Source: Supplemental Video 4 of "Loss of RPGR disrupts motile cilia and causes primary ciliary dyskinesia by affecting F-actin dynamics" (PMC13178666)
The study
The authors grow human airway multiciliated cells at an air-liquid interface, from patients with RPGR variants or from healthy donor cells with RPGR knocked out by CRISPR, and study their cilia, their beating and apical F-actin.

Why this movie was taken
It belongs to the drug-treatment experiments on knockout cells. Four grayscale panels side by side, labelled from left to right: Control; RPGR KO; RPGR KO + 0.1 uM LatA (latrunculin A, an actin polymerization inhibitor); RPGR KO + 20 uM Y27632 (a ROCK inhibitor). The signal is most likely wheat germ agglutinin-Alexa Fluor 488, which the paper uses to mark the glycosylated motile cilia for live imaging on an inverted fluorescence microscope. Drugs were probably added from air-liquid interface day 0 and cells filmed at week 4; this and the donor (bronchial or nasal) are not stated for the movie. No clock or scale bar is visible; frame interval not known.

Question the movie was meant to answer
How do the cilia move in control cells, in RPGR knockout cells, and in knockout cells given either drug?

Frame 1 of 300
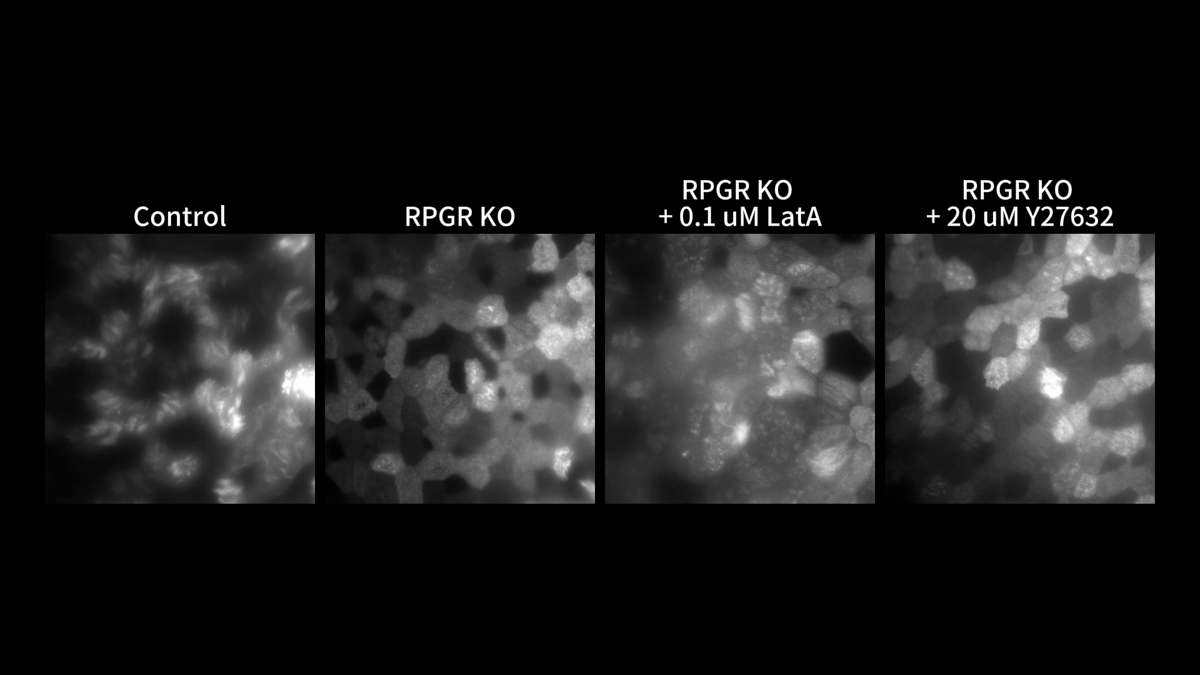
The system is human airway epithelium, in which multiciliated cells sit among secretory and other non-ciliated cells. Each multiciliated cell normally carries a few hundred motile cilia, whose basal bodies dock in an apical actin meshwork; axonemal dyneins bend the cilia together to drive mucus. RPGR is best known from photoreceptors, where it acts at the ciliary transition zone and is linked to actin turnover. The experiment asks whether losing RPGR impairs the ciliary layer and its motion, and whether limiting actin polymerization (LatA) or ROCK-driven actomyosin contractility (Y27632) restores them.

In this frame, control cells bear tufts of long cilia, seen as clustered, oriented streaks of probable wheat germ agglutinin label. Knockout cells show mostly flat, polygonal apical faces with grainy label and only a few bright patches, suggesting sparse, short or missing cilia; the lectin probably also binds surface glycans and microvilli, and a lower focal plane could hide cilia. With LatA, several knockout cells carry parallel, brush-like streaks or dense tufts, consistent with longer cilia lying aligned, though neighbours remain grainy. Y27632-treated cells look closer to untreated knockout, with scattered brighter, textured cells. One still cannot show beating, so rescue of motion remains open.

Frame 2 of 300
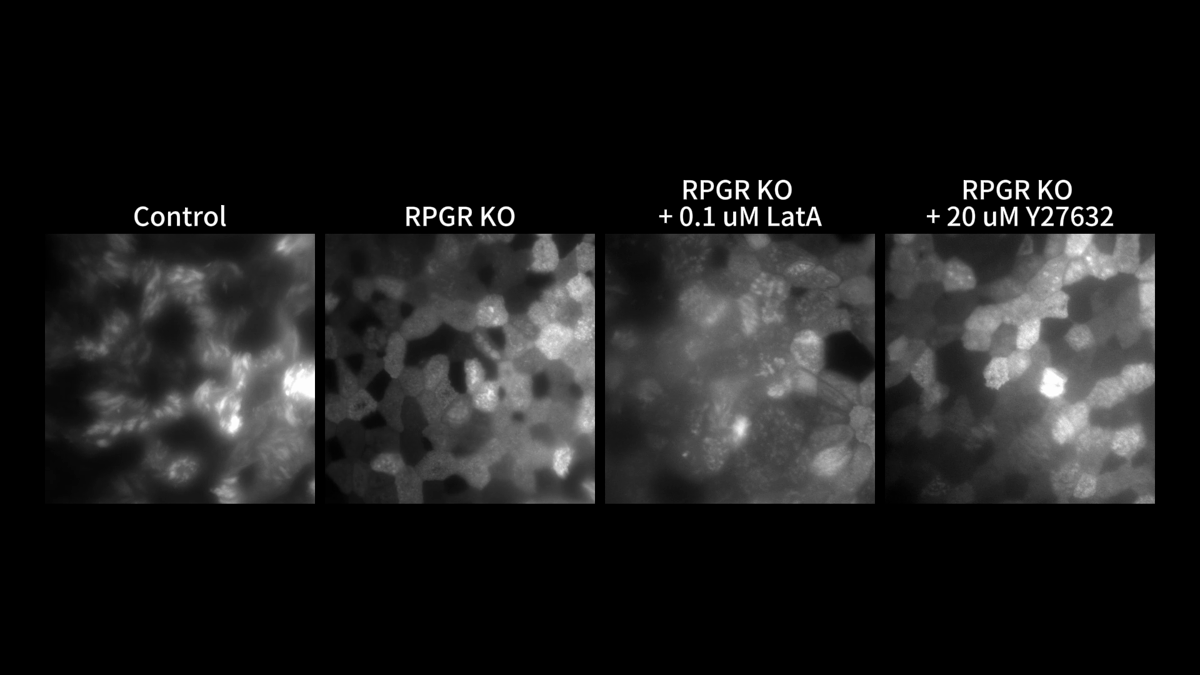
Motile cilia are changing posture while the epithelium beneath them holds still, as expected if axonemal dynein is bending them within a beat cycle. In control cells, streaks within most tufts shift and reorient between the two frames. Most knockout cells keep almost the same grainy apical pattern, so any cilia there move little or are too short or out of focus to register. The exceptions are a strongly labelled tuft near one edge of the field and a cell cut by the opposite edge, whose labelled outline shifts.

With LatA, several knockout cells visibly move their cilia: the bundle beside the unlabelled cell regroups, the large lower tuft draws its splayed strands together, and the compact brush of an upper cell spreads into parallel rods, while cell borders stay in place. That favours mobile cilia over fixed surface folds for these streaks. Limiting actin polymerization may have let more cilia form or extend, but motion remains patchy. With Y27632, the brightest cell changes its outline (its label clips, hiding the inner pattern) and a dimmer cell nearby shifts its cilia, while many other faces look still. Two frames cannot give beat frequency or coordination.

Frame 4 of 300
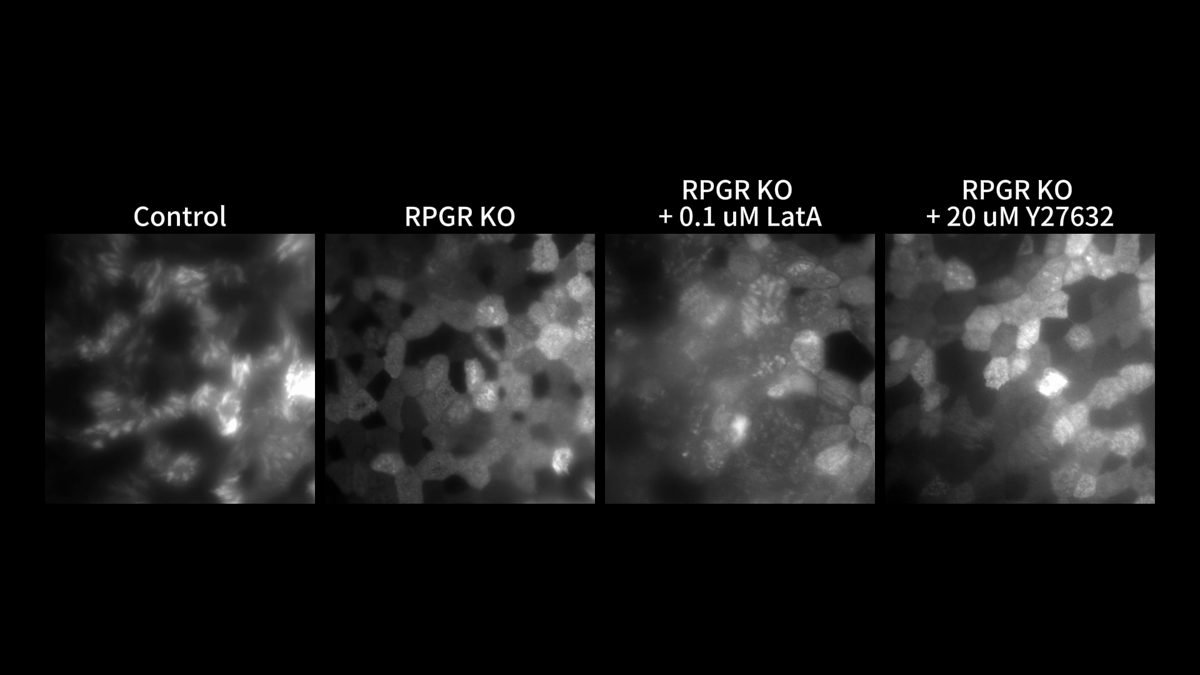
Axonemal motors are working in a few knockout cells, so losing RPGR has not abolished ciliary motion. One strongly labelled cell near the edge of the knockout field rearranges its speckled tuft into a ring of label around a darker centre, and one of the bright pair in mid-field slightly redraws its short streaks, while both cells' outlines and neighbours stay put. Motion does not simply follow label: a dim cell near the opposite edge slowly turns its speckles, and a faint cell just below the bright pair shifts its own, while several bright grainy faces stay still. The deficit therefore looks partly like too few or too short cilia, though weak beating is not excluded.

Control tufts again shift their streaks across much of the field. With LatA, cilia beside the unlabelled cell regroup again, and an upper cell's clumps resolve into aligned rows, supporting repeated motion there. With Y27632, the brightest cell changes its outline again, and the dimmer cell near it and a pair of cells on its far side also shift their label, so motion is not limited to one cell.

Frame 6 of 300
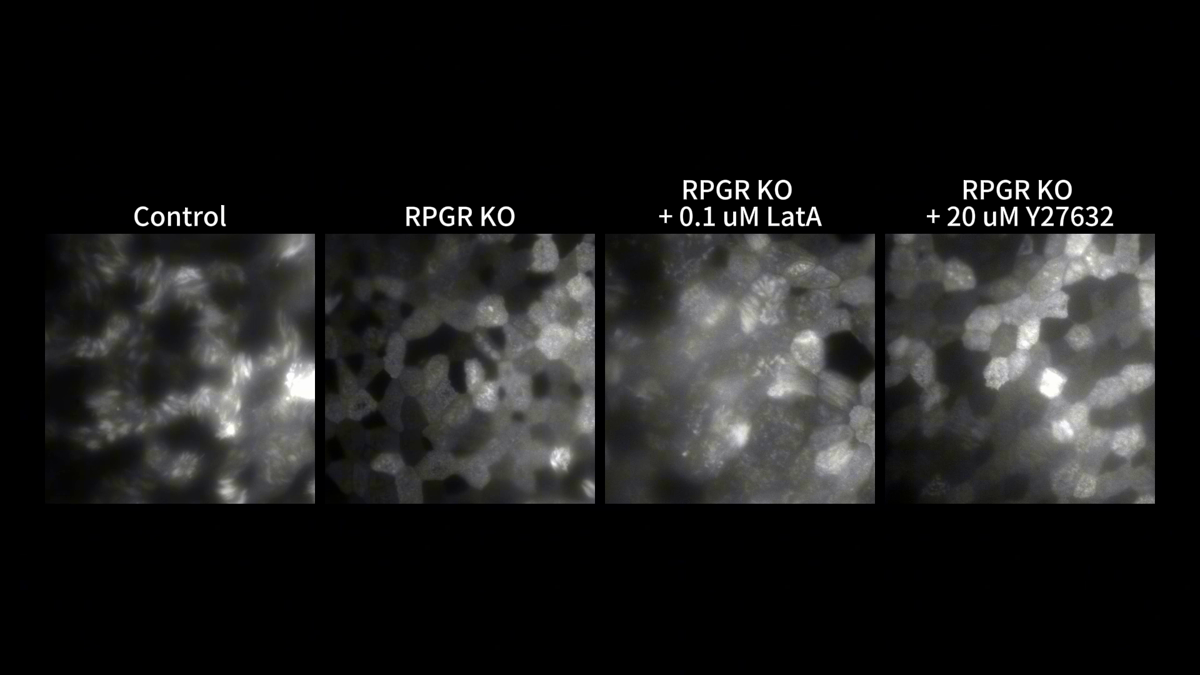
Ciliary bundles in the LatA-treated knockout cells are swinging as units. Beside the unlabelled cell, a bundle that was drawn into a narrow tongue opens into a broader fan of strands, still gathered at its far end, while the cell's edge stays fixed. Lower down, a bright tuft shifts and spreads. This is what dynein-driven bending of long, neighbouring cilia would look like, probably held together by fluid coupling or mucus; their length is what makes the movement so visible.

Control tufts redraw their streaks across many cells. In the knockout, the cell near the edge changes its tuft again but most grainy faces do not, so motion stays confined to few cells. With Y27632, the brightest cell changes shape, and a second cell just below it gathers its label into a compact spot, so at least two cells there move cilia.

All four cultures then seem to freeze together, almost certainly a repeated video frame rather than a pause in beating.

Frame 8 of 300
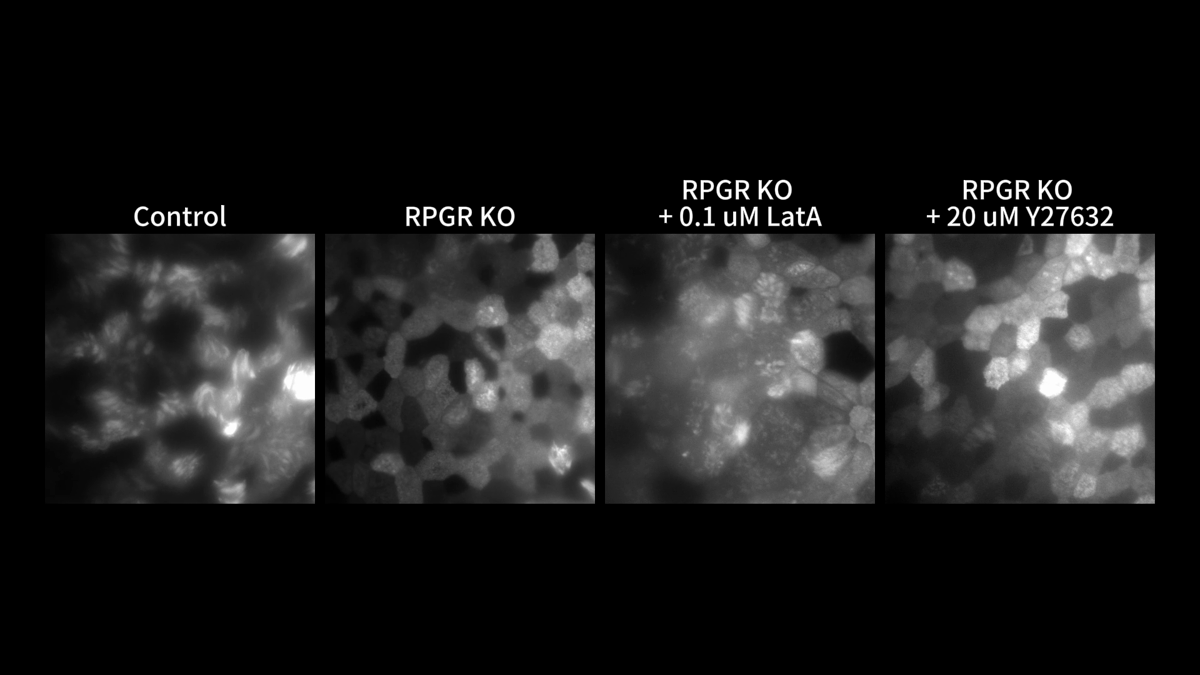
The long ciliary bundles in the LatA-treated knockout cells are now partway through a swing, and their motion looks cyclic rather than a one-way drift. Beside the unlabelled cell, the strands that had opened into a fan draw back to a shorter, blunt bundle. The broad streaks over the adjoining cell thin out, exposing dark lines that run along them, probably gaps between ciliary bundles or a cell border they had covered. A nearby row of short rods turns, and the large lower tuft re-splays its strands. The changes build over consecutive frames, as expected if dynein bends neighbouring cilia roughly together, though the beat rate stays unknown.

Control cilia swing too, and some tufts near the brightest patch now curve into hooks or loops, a shape consistent with bent axonemes. In untreated knockout cells, the edge cell again redraws its tuft into spiky streaks, and the cell cut by the opposite edge swings its label, while most faces stay still. With Y27632, the brightest cell changes shape, the cell below it spreads its compact spot again, and at least three dimmer cells also shift label within their borders. Motion there is spread over several cells, but in short strokes that are easy to miss.

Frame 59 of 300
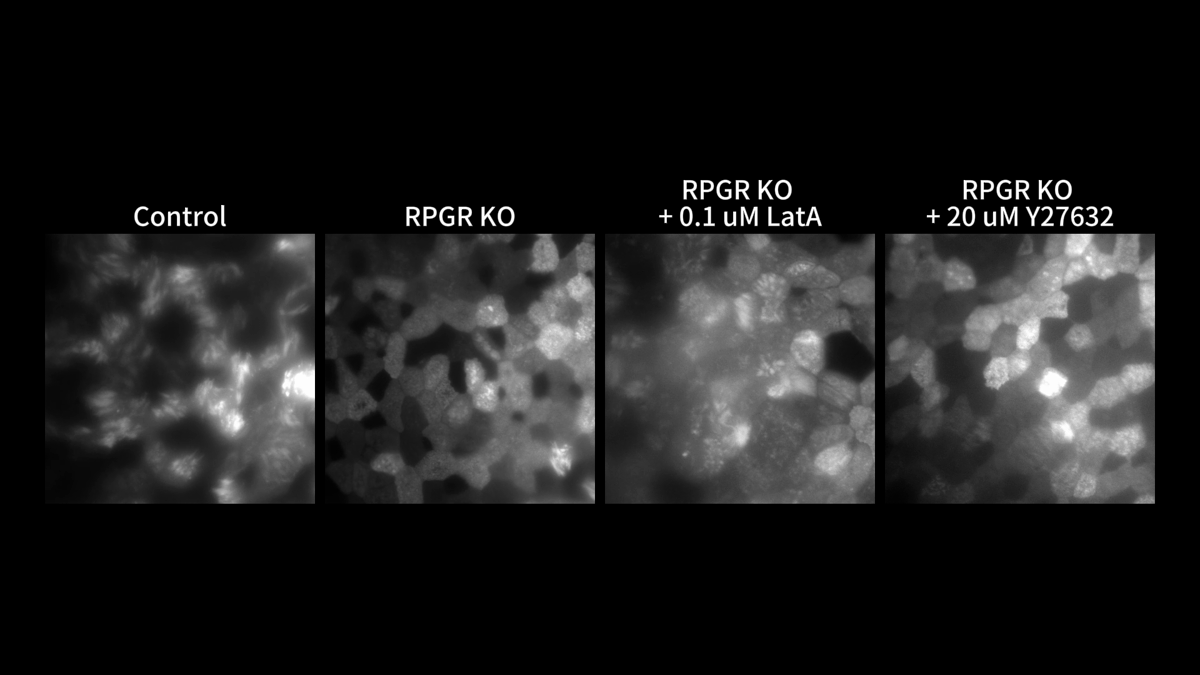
The cilia are in sustained, cyclic motion: after many strokes, the same cells are still moving and the epithelium has not rearranged. That is expected if any drug effect was established over weeks of treatment, leaving only dynein-driven bending visible in a short recording.

In LatA-treated knockout cells, the bundle beside the unlabelled cell opens into a fan and closes to a blunt tuft about every 6.5 movie frames. Streaks over the adjoining cell keep the same period with a fixed lag, so these two patches move in related phases. Nearby, a loose group of short clumps also shifts repeatedly, suggesting that even a sparsely ciliated apical face can move its cilia.

Control tufts remain active across most of the field. In untreated knockout cells, the edge cell still redraws its tuft, more slowly, about every 12 to 13 movie frames; about five other cells move too, most of them dim or cut by the field's edge, while most faces stay static. With Y27632, roughly ten cells show small, regular strokes, including several dim ones. No additional cells obviously begin moving.

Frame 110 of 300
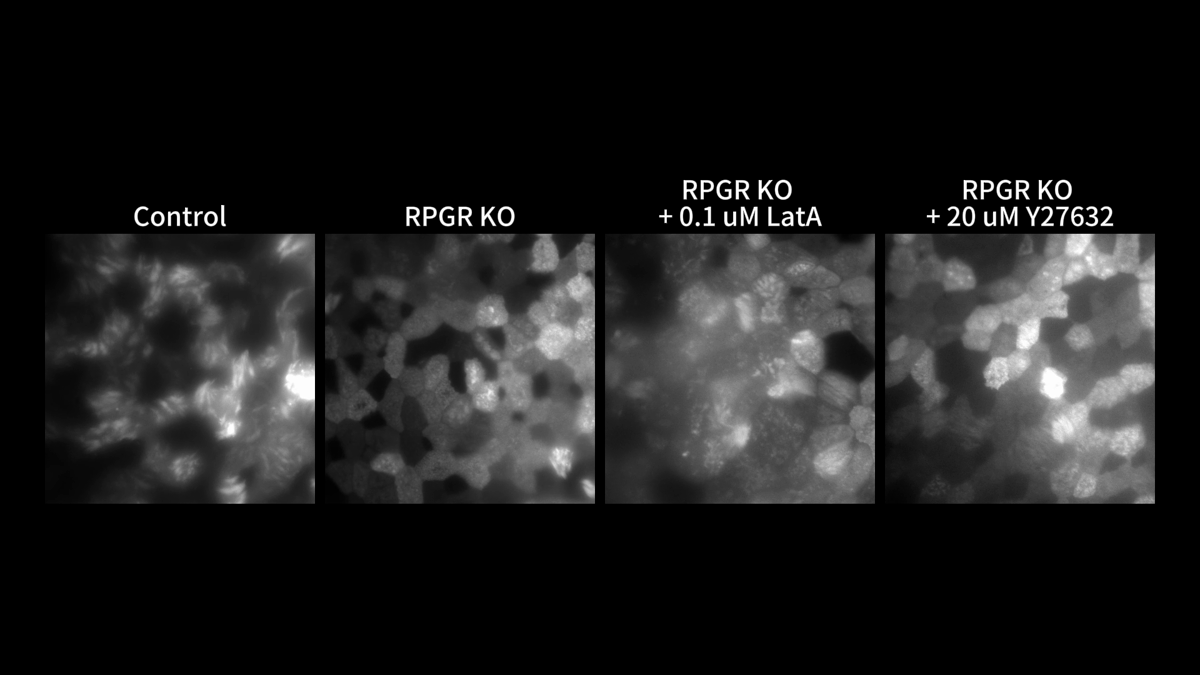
Dynein-driven beating carries on with no visible loss of stroke, and the epithelium keeps the same cells and borders, so these cilia are still being powered many cycles later.

In the LatA-treated knockout cells, the fan beside the unlabelled cell goes from open to a blunt tuft and back in about six movie frames, some of them repeats. This cannot be turned into a beat frequency, because the frame interval is unknown and sparse sampling could alias a faster beat. The brush of parallel rods in an upper cell is at its most compact as the fan opens here, but it takes about 8.5 frames per cycle, longer than the fan. The two cells therefore drift in and out of step, which argues for independent beating rather than a metachronal wave linking them.

Control tufts still move widely, with long, curved strands at the field edge. In untreated knockout cells, the edge cell still makes the most conspicuous strokes, with weaker motion in a few dim or edge-cut cells among static faces. With Y27632, the cell below the brightest now shows parallel stripes, probably aligned cilia, and several dimmer cells keep up short, regular strokes. Motion has not obviously spread in either culture.

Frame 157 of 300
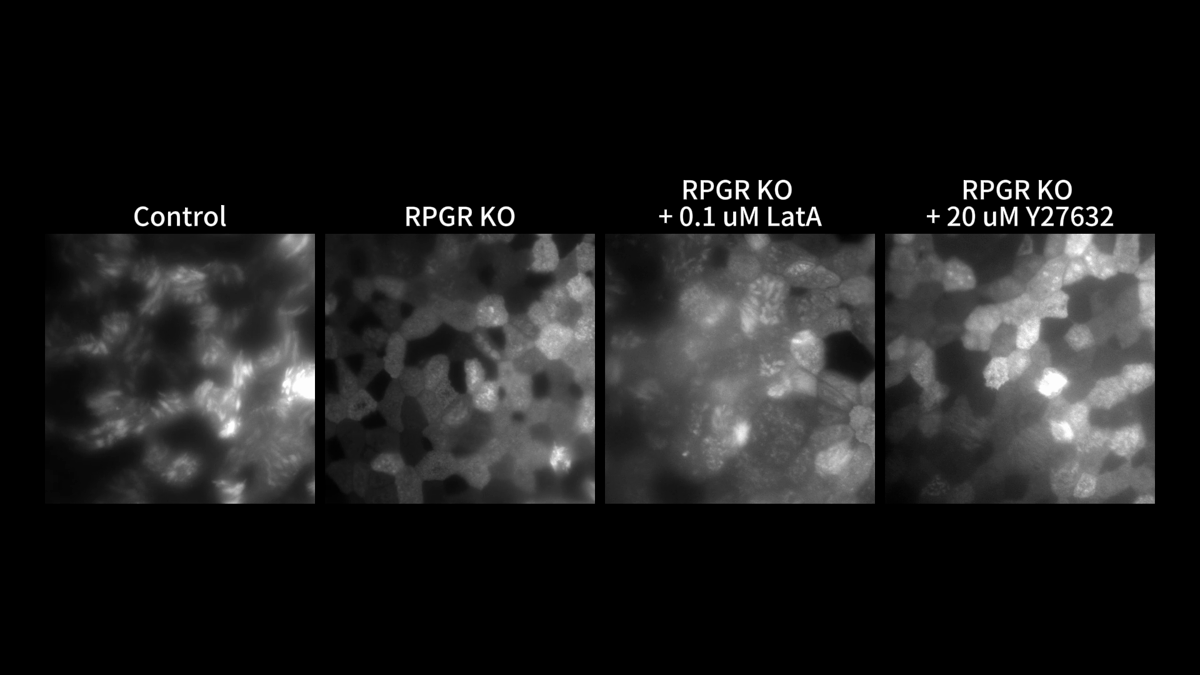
The ciliary layer is in a steady state: the same cells beat over the same borders, and no culture gains or loses active cells. Axonemal dyneins remain powered, so the differences between cultures probably reflect how many beating cilia were built during weeks of culture, and how long they are.

In LatA-treated knockout cells, the fan beside the unlabelled cell still closes, opens and returns to nearly the same blunt shape. The brush of rods is compact in one closed phase and longer in the next, as expected from its slower cycle. The low bright tuft (about 7.4 movie frames per cycle) and the large lower tuft (about 8) keep their own rhythms too. Each ciliated cell thus appears to run its own clock, with local linkage only beside the fan.

Control tufts still move widely. Untreated knockout motion is strongest in the edge cell, with a few weaker cells. About ten Y27632-treated cells move, most with small strokes in about 5 to 7 frames per cycle, fewer than most control tufts need. If the panels share one frame rate, ROCK-inhibited cilia are not slow; they are probably too short or too few. If these fields are representative, excess actin polymer may limit knockout cilia more than ROCK-driven tension does, but this is a guess from single fields and one dose per drug.

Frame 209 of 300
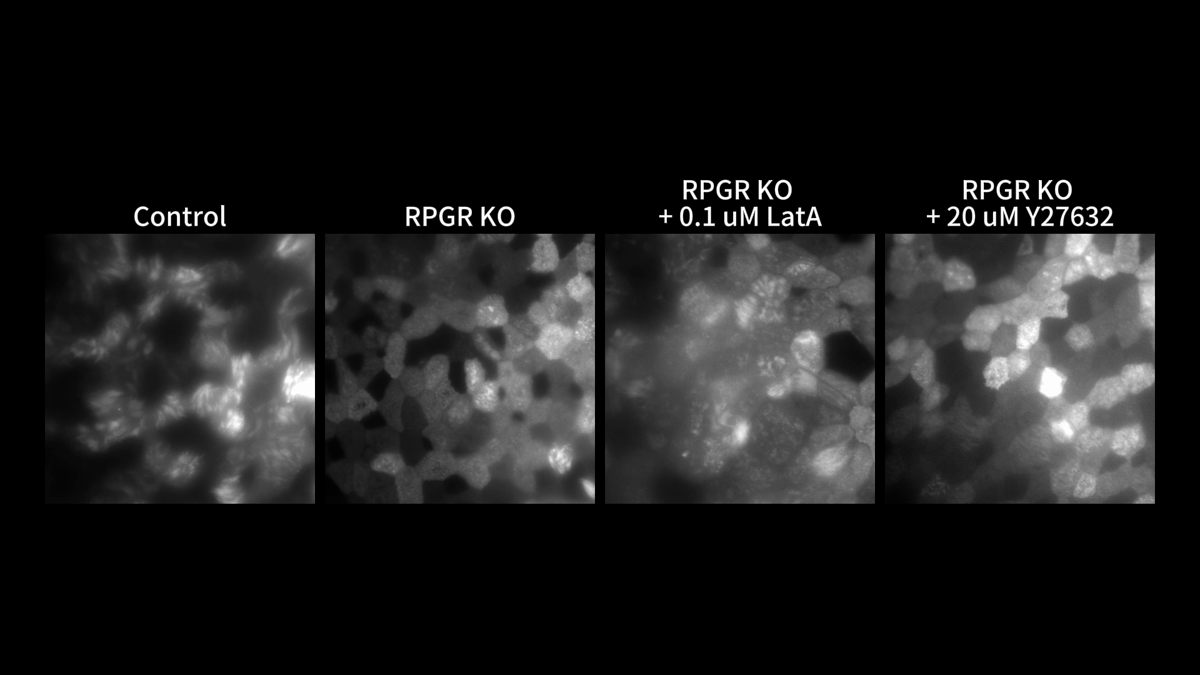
The ciliary layer is unchanged after many more cycles: the same cells beat over the same borders, with no clear loss of stroke or recruitment of new cells. Axonemal dynein is still powered, so the sparse knockout motion is not a brief pause caught by the recording.

In LatA-treated knockout cells, the fan beside the unlabelled cell still opens and returns to a blunt tuft, and the sparse clumps nearby keep regrouping around the same spot, as expected for cilia rooted in one apical surface rather than drifting mucus. Sharp cell borders persist there, so this dose has probably left enough junctional actin to hold the epithelium together.

Control tufts keep redrawing their streaks widely. In untreated knockout, the edge cell still rearranges its tuft, and a few dim or edge-cut cells move more weakly among static faces. With Y27632, the cell below the brightest again alternates between stripes and a compact patch, about every 11 movie frames, while dimmer cells around it beat in shorter cycles. ROCK inhibition may therefore give a modest gain in moving cells over untreated knockout, but most of the upper half of its field stays still.

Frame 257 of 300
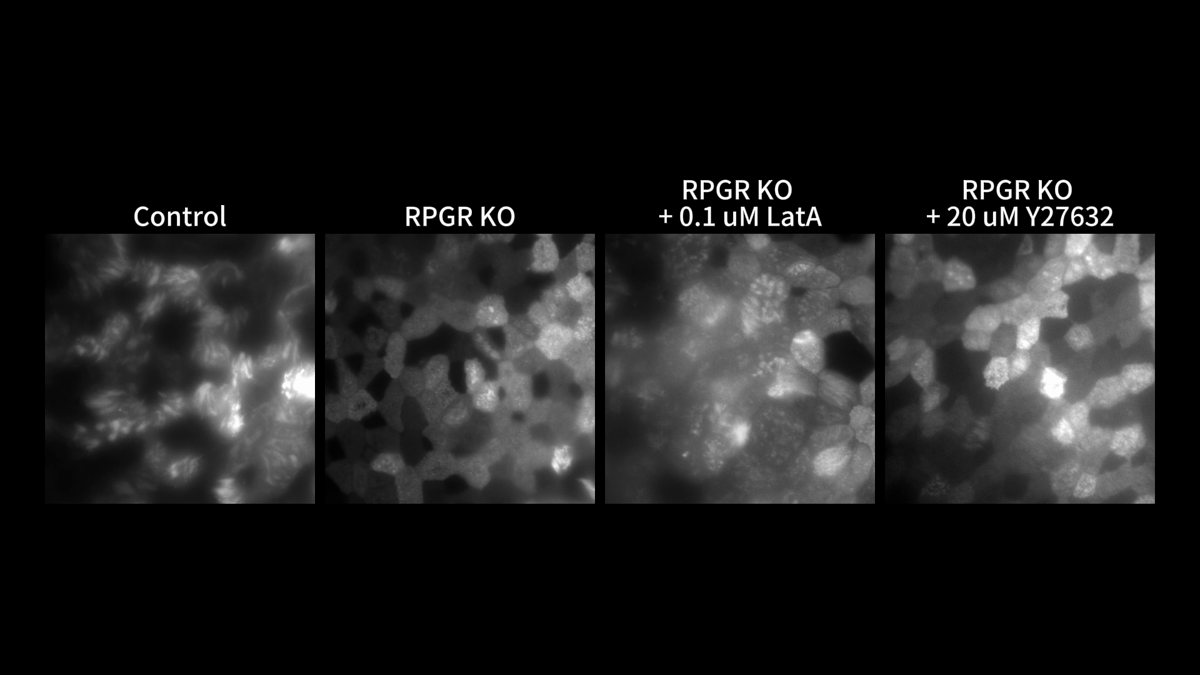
Beating remains in the same steady state: no culture has gained or lost active cells, and the epithelial borders have not moved, so dynein is still driving strokes in the cells that were moving earlier.

The LatA-treated knockout cells now give a clearer picture of coupling. The fan beside the unlabelled cell closes to a blunt tuft and reopens over about 6.5 movie frames, as it did much earlier, so its apparent rhythm is stable. Streaks over the adjoining cell again broaden as the fan opens and thin as it closes, whereas the more distant brush of rods, on its slower cycle, is long in one blunt phase and compact in another. Contact or fluid forces may therefore link the adjacent cilia without synchronizing the whole field, although overlapping cilia from one cell could look the same.

Control tufts still move broadly. Untreated knockout motion is strongest in the edge cell and weaker in a few others, and Y27632 motion continues as small strokes in about ten cells.

